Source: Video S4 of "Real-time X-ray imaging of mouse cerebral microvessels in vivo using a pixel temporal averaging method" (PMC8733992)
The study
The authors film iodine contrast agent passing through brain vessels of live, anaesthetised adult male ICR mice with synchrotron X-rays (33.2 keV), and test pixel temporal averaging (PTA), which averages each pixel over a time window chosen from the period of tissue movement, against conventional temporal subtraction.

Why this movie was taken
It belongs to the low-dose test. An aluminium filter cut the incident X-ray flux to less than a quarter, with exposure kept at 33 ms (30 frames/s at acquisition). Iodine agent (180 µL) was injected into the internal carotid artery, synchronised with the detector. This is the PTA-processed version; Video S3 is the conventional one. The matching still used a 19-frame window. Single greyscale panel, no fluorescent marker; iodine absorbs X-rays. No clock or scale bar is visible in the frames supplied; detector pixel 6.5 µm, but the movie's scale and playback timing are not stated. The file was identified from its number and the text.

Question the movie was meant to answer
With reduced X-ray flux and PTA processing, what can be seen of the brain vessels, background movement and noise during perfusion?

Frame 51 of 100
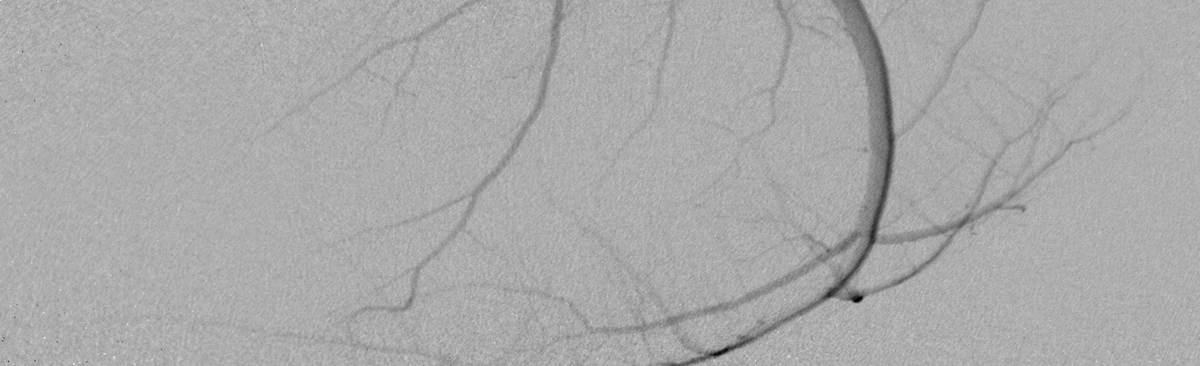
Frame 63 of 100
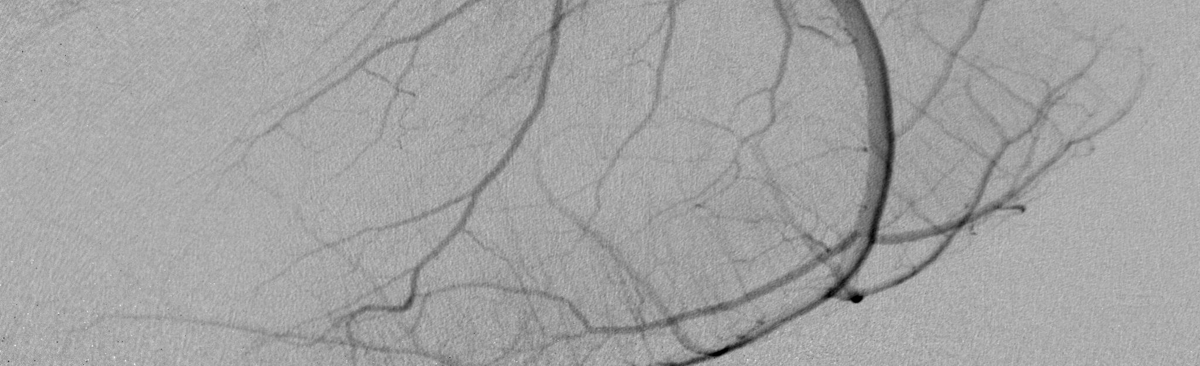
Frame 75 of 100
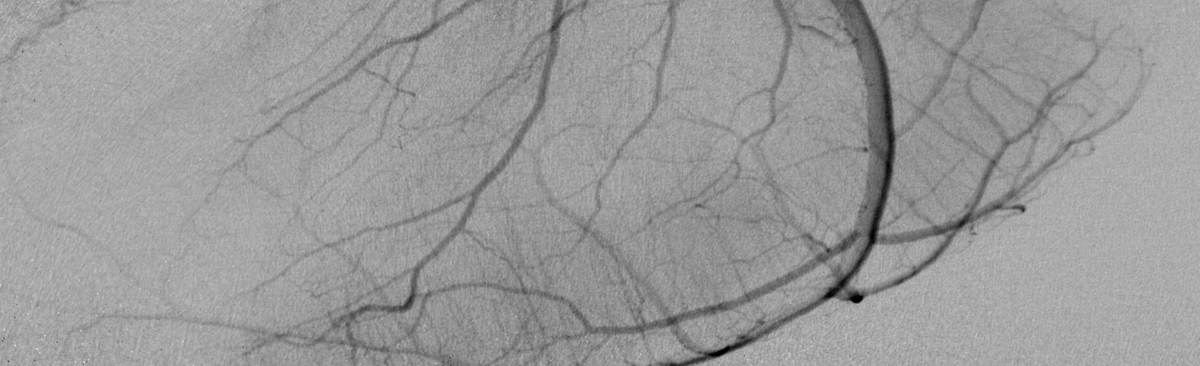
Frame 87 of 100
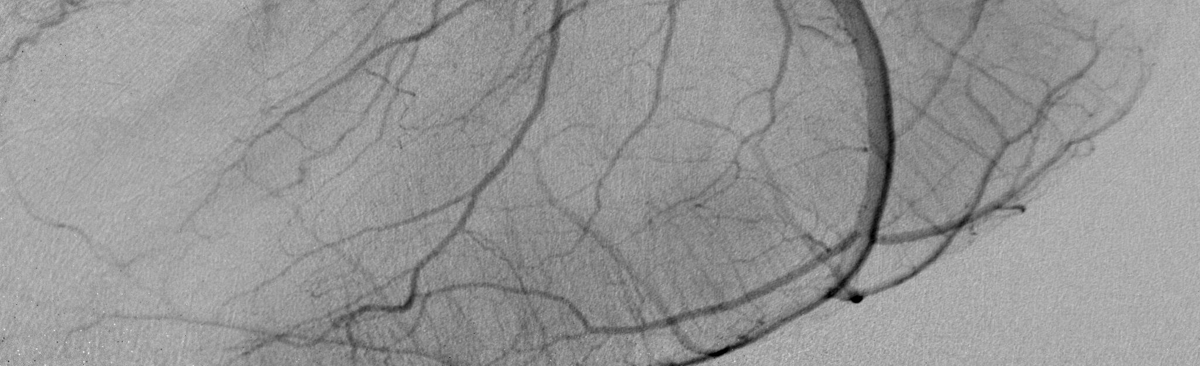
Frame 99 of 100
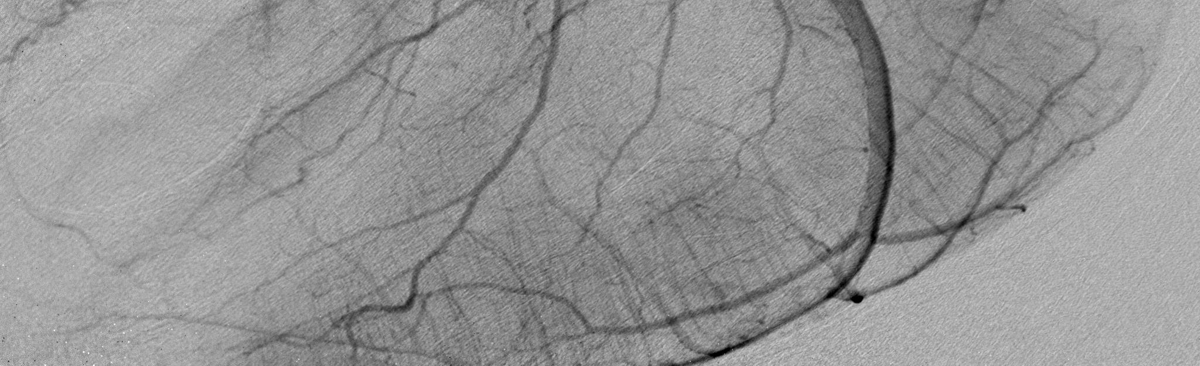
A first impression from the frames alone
Branches at the bend seem to inherit the trunk's pale or dark side, as if two blood streams share one lumen. Seen: a sharp dark outer strip lies beside a broad paler band, with a fixed diagonal boundary inside the lumen. The wide branch leaving the outer side of the bend matches the pale band's grey level, although it is wider than the darker lower branch. The narrow continuation follows the dark strip. If calibre alone set absorption, the wider branch should be darker. Established: the two anterior cerebral arteries of rodents often join into one azygos artery, and low-inertia flow mixes slowly across a lumen. Inference: iodine-rich blood from the injected side may run beside blood diluted by another inflow, and the branches may sample different streams. The notes favour overlap of two vessels; the branch grey levels are evidence they did not use. A flattened or end-tilted vessel, or simple overlap, could also explain the pattern.

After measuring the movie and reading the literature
Two-toned mouse brain vessel: overlap likelier than streaming
In one X-ray perfusion of one mouse brain, a large vessel is dark along one side and pale along the other and its branches differ in the same way; no depth view exists, but the measurements fit overlapping or flattened vessels somewhat better than two unmixed streams of blood.

The test that would settle this, a second view or tomography, does not exist in these files, so the cause is untested. The count is one vessel in one perfusion; Video S3 appears to be the same perfusion without averaging.

What is seen is real. The vessel has a dark outer strip about 9 px wide and a pale inner band about 26 px wide. A round uniform lumen fails at 18 of 18 positions, with one half 1.4-2.5 times as dark as the other, in both S4 and S3. The comparable S2 trunk is even at 9 of 10 positions. The wide right branch is fainter than the narrower lower branch (peak 43 at 11 px, against 71 at 7 px), and the narrow continuation resembles the strip.

The proposed cause is two unmixed blood streams. Three measurements speak for it, or at least not against it. Branch iodine is not equal after path correction (c about 4 against 10-11). The pale side fills later, with a range excluding zero, in 3 of 6 trunk bands, one barely. The boundary is fixed. Three speak against it. The pale-to-dark ratio falls from 0.65 to 0.36 downstream, with one reversal, although mixing should bring the sides together; the pale side fills earlier in 1 of 6 bands. The dark lower right branch is at least as late as the pale branches, so timing does not sort branches by tone. And branches in S2, whose trunk is even, also differ twofold, so unequal iodine is not a signature of streams.

One further inference weighs towards geometry. Both wide branches have about twice the iodine per unit path of the pale band, if the band is round. A branch cannot exceed the stream feeding it, so the band is thin along the beam or the branches are tilted. With that freedom a single iodine concentration can explain the tones. The injection, 133 µL/s, probably exceeds normal flow, but reflux is unknown.

I favour projection at about 75%: a narrow vessel or aligned pair beside or over a wide one, or one flattened trunk. The shared outer edge, about 200 px long, is awkward for two separate vessels, and a ribbon model fits nearly as well. Streaming keeps about 15%.

The paper shows the trunk in Fig. 6 without comment and uses it only for contrast-to-noise in Fig. 7. Streaming after carotid injection in rats is already described (PMC4015060). Nothing new is established here.

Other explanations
Two unmixed streams in one lumen (about 15%). For: fixed boundary; branch tones follow the sides in 3 of 3 segments at the bend (two wide, one narrow); uncorrected for tilt and overlap, c differs twofold; pale later in 3 of 6 bands. Against: contrast grows downstream; pale is earlier in 1 of 6 bands; the dark lower right branch is as late as the pale ones (S3 t50 47.6 against 45.6-46.0 for the near wide segments); twofold c spread also occurs across S2 branches (2.8-5.7) where the trunk is uniform. Injection at 133 µL/s probably exceeds mouse brain flow (established knowledge, not measured), making a lasting diluted inflow less likely; reflux is unknown. A flattened lumen carrying streams is also possible.
Gravity layering of contrast agent (about 5%): would also need to explain the strip continuing as its own vessel; mouse posture is not stated.
Display or averaging artefact (about 5%): the pattern is in S3 without averaging and the strip is not clipped (peak about 150 of a 175 baseline). Display linearity is unverified; phase contrast could sharpen edges.

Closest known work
PMC4015060 (passages opened) is nearest: it states that rat internal carotid injection involves streaming of infusate with heterogeneous delivery, citing Saris 1988 (not opened). Same: rodent carotid iodine injection. Differs: rat, slow injection, no two-toned vessel. What would be new is streams resolved inside one intracranial vessel, which these data do not establish.
PMC6492185 (passages opened): human artery-specific labelling allowing for mixed supply; no streams inside a lumen in the passage returned.
PMC5826213 (passages opened): mouse cerebral artery diameters, about 110-165 µm in the rows returned, so this trunk (about 300 µm) is wider.
PMC3299776 (passages opened): rat synchrotron angiography; nothing on two tones in the passages returned.

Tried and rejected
Equal-iodine test after path correction: came out unequal in S4, which taken alone goes against projection; S2 is as unequal, so it does not decide. A 2.5-frame lag of the pale side without background subtraction shrank to between -0.65 and +1.34 frames with local background. Absorbance conservation down the trunk was too noisy. A ribbon model fits nearly as well as two vessels, so geometry stays open. In S1 a round-lumen fit also fails at 10 of 10 (16-21% residual), though its halves are equal at 8 of 10 within 7%; S1 was not background-subtracted and its display was not checked for clipping, so fit failure alone is not specific and the side-to-side asymmetry is the stronger evidence.

